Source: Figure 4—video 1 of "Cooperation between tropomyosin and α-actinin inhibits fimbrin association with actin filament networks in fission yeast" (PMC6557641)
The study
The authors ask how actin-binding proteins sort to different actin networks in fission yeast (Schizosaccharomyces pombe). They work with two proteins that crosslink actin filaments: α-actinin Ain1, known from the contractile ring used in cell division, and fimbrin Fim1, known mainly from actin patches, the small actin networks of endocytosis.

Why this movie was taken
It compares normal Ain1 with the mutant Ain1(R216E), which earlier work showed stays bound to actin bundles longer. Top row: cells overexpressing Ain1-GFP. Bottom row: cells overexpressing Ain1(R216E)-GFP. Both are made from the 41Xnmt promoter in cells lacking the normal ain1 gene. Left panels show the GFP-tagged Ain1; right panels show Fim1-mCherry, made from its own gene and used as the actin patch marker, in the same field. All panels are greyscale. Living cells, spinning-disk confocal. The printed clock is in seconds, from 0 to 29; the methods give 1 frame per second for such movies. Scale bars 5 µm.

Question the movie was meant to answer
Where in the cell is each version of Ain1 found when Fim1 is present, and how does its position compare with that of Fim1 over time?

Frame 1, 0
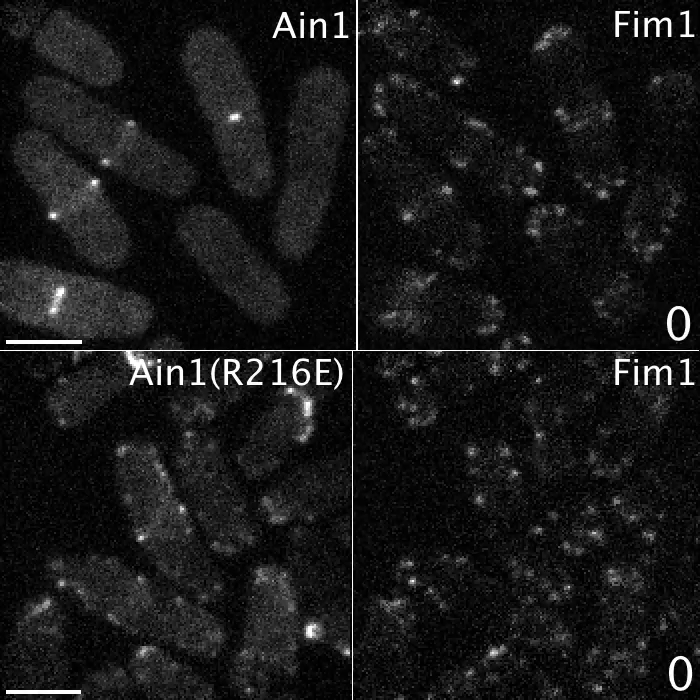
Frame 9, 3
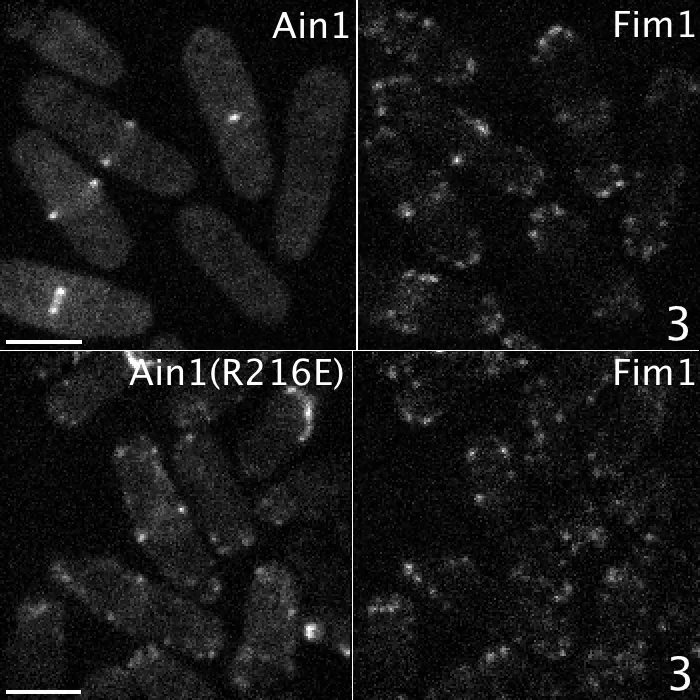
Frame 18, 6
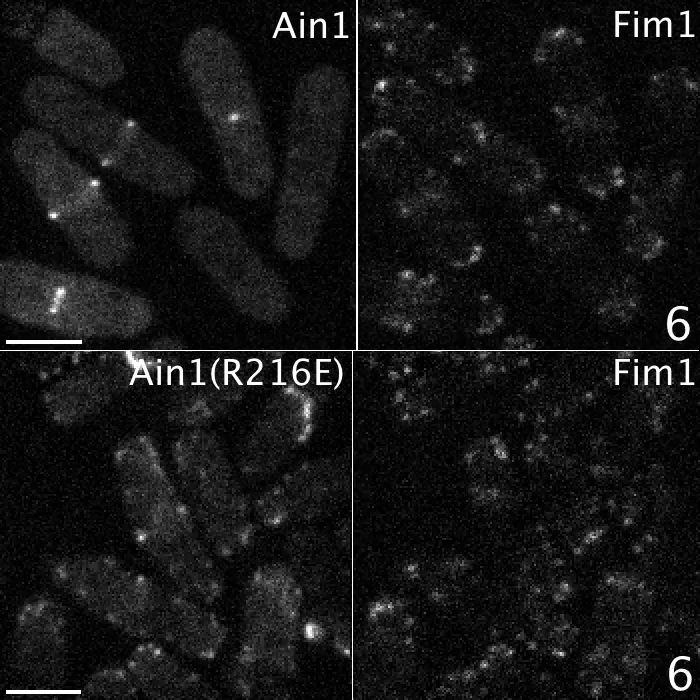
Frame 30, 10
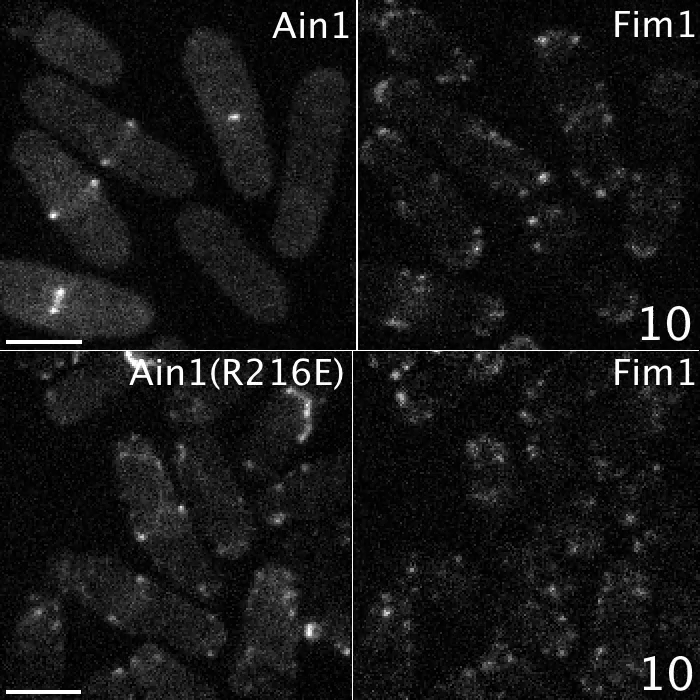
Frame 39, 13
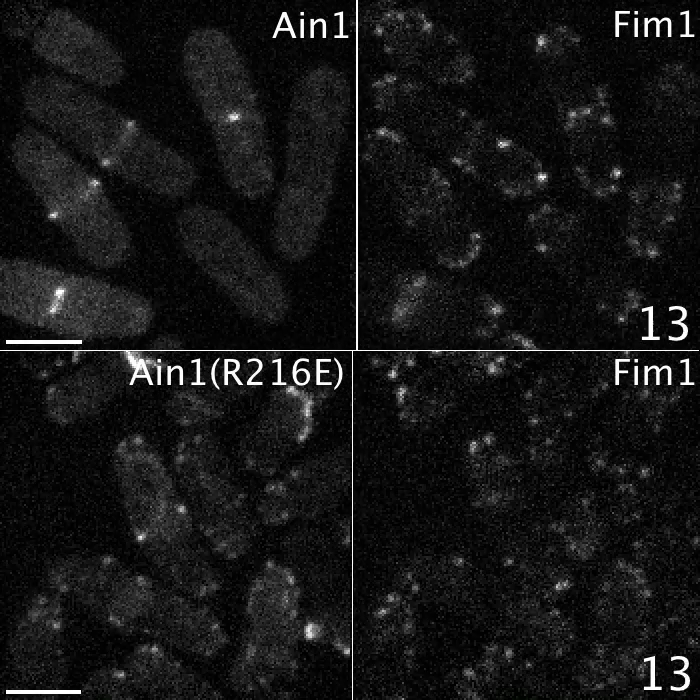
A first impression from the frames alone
Ain1(R216E) invades endocytic patches and comes and goes with Fim1, while overexpressed wild-type Ain1 does not. Seen: R216E forms cortical puncta where Fim1 marks patches. The two signals rise and fall together (puncta gained at about 13, 17 and 24 s, lost at about 17-20 and 24-28 s). Wild-type Ain1 stays diffuse or in rings beside cycling patches. The notes measured a same-second correlation of 0.41 against 0.05. Known: R216E stays on bundles longer. Inference: release rate, rather than protein amount, may set which network a crosslinker can enter. Patch turnover also continues with a slow crosslinker inside, so disassembly probably removes the filaments rather than waiting for the crosslinker to release.

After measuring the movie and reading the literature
Slow-releasing crosslinker mutant enters endocytic actin patches
In one filmed field, a mutant of the yeast actin crosslinker alpha-actinin that lets go of actin more slowly appeared and faded with fimbrin at endocytic actin patches in all eight cell regions measured, while the normal protein was almost absent there in seven cells; the source paper itself reports this result.

Fission yeast keeps two actin crosslinkers largely apart: fimbrin Fim1 in endocytic patches, alpha-actinin Ain1 in the division ring. The movie asks whether a slower-releasing Ain1, R216E, crosses over. Some tests cannot be run here: there is one field per genotype, no off-rate measured in these cells, no single-colour control and no R216E without Fim1. The cause is therefore untested; only the location and timing are seen.

What is seen is clear. The file repeats each second about three times, and the panels of each row are cropped differently, which distorted the reader's comparison. With panels registered and rings masked, Ain1 and Fim1 fluctuate together with r 0.245 for R216E and 0.042 for wild type. Cell by cell, r exceeds 0.1 in 8 of 8 R216E regions and 0 of 7 wild-type cells. Patch by patch, 16 of 34 tracked Fim1 patches carry R216E above background, against 3 of 37 for wild type, and R216E peaks with Fim1 without measurable lag. A simulated patch signal in the wild-type panel is readily recovered.

Some measurements go against a simple reading. Half the tracked patches, and most detected R216E puncta, lack a detected partner. Wild type keeps a faint residual in 5 of 7 cells, which could be bleed-through. The reader's dated field-wide gains are not supported. My test did not detect the paper's entry of wild-type Ain1 when Fim1 is deleted, so it misses weak entry.

Release rate rather than amount is a reasonable inference and the paper's own. Expression is no higher for R216E. Yet in vitro the two Ain1 versions lower Fim1 on bundles alike, and one mutant cannot separate off-rate from affinity. The second inference, that patches must dismantle filaments because the crosslinker leaves slowly, does not follow: the cited rates give R216E a stay of 1.5-3 s, shorter than its rise and fall and far shorter than Fim1's in vitro stay. Single-molecule work shows patch proteins exchanging within 1-2 s in vivo.

The source reports the finding in full: video title, Fig. 4 with 9% against 100% of cells, the residence-time argument, and a scoring rule that the two trajectories match. What is left is a zero lag and a load proportional to Fim1 (r 0.64), which shared dependence on patch actin would also give. Whether R216E slows the patch stays undecided: tracked widths agree but loosely, and the Fim1 autocorrelation is slightly slower. I score it as already in the source paper.

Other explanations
(1) mCherry bleed into GFP: cannot make the R216E signal (under 5%), since wild-type cells with bright Fim1 patches give slope 0.029 against 0.198. It may well make the wild-type residual, which is similar in most cells. No single-colour control exists.
(2) Shared focus or drift: under 3%. Spatially shifted controls are near zero and co-localisation falls to background at 10-15 s shift.
(3) More R216E protein: under 5% on the expression plot; cell-to-cell differences in this field are untested.
(4) Display scaling or unequal panel crop: changes size, not sign; the contrast survives registration, cytoplasm scaling and injection.
(5) Higher affinity, faster on-rate or an opened CH1-CH2 domain rather than off-rate itself: not separable; 30-40% that it contributes, about 20% that it is the main cause. Utrophin CH1-CH2 mutants with similar dwell times localise differently.

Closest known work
Nearest: PMC6557641 (source, opened): same strains, same finding, same proposed cause. Left over: only a lag estimate and a patch-by-patch amplitude relation from one field.
PMC6977972 (opened): single endocytic molecules, Fim1 included, stay about 1-2 s in fission yeast patches that last about 20 s; Fim1 recovers quickly after bleaching. Same network, no Ain1; it warns against using in vitro release rates as a limit on patch disassembly.
PMC5404920 (opened): Fim1, Cdc8 and Adf1 compete and on/off rates are proposed to matter; different proteins.
PMC7688639 (opened): CH1-CH2 mutants redistribute between actin networks in neutrophils, some with little change of dwell time; different protein and cell.
PMC6834286 (abstract only): yeast lacking crosslinkers, patch stiffness and endocytosis; no misplaced crosslinker.
Li et al. 2016, which characterised R216E, was not found by search; known only through the source paper.

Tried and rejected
R216E lagging Fim1: pixel cross-correlation leans slightly to Fim1 first in both rows, tracked patches give an interval spanning zero; not supported. Slower patches with R216E: tracked widths equal but loosely bounded, autocorrelation slightly slower; undecided, and my earlier 'unchanged' was too strong. Field-wide waves of puncta: channel counts uncorrelated; rejected. Bleed-through or drift as the source of the R216E signal: rejected. Wild-type residual as the paper's rare positive cells: not favoured, since it is weak in 5 of 7 cells rather than strong in one; slight bleed-through or faint general entry fits better. Rescue of wild-type entry by fim1 deletion: not detected by my measure, which is too insensitive to contest the paper. First cell outlines were misplaced and redrawn; the outcome was 8 of 8 and 0 of 7 both times.

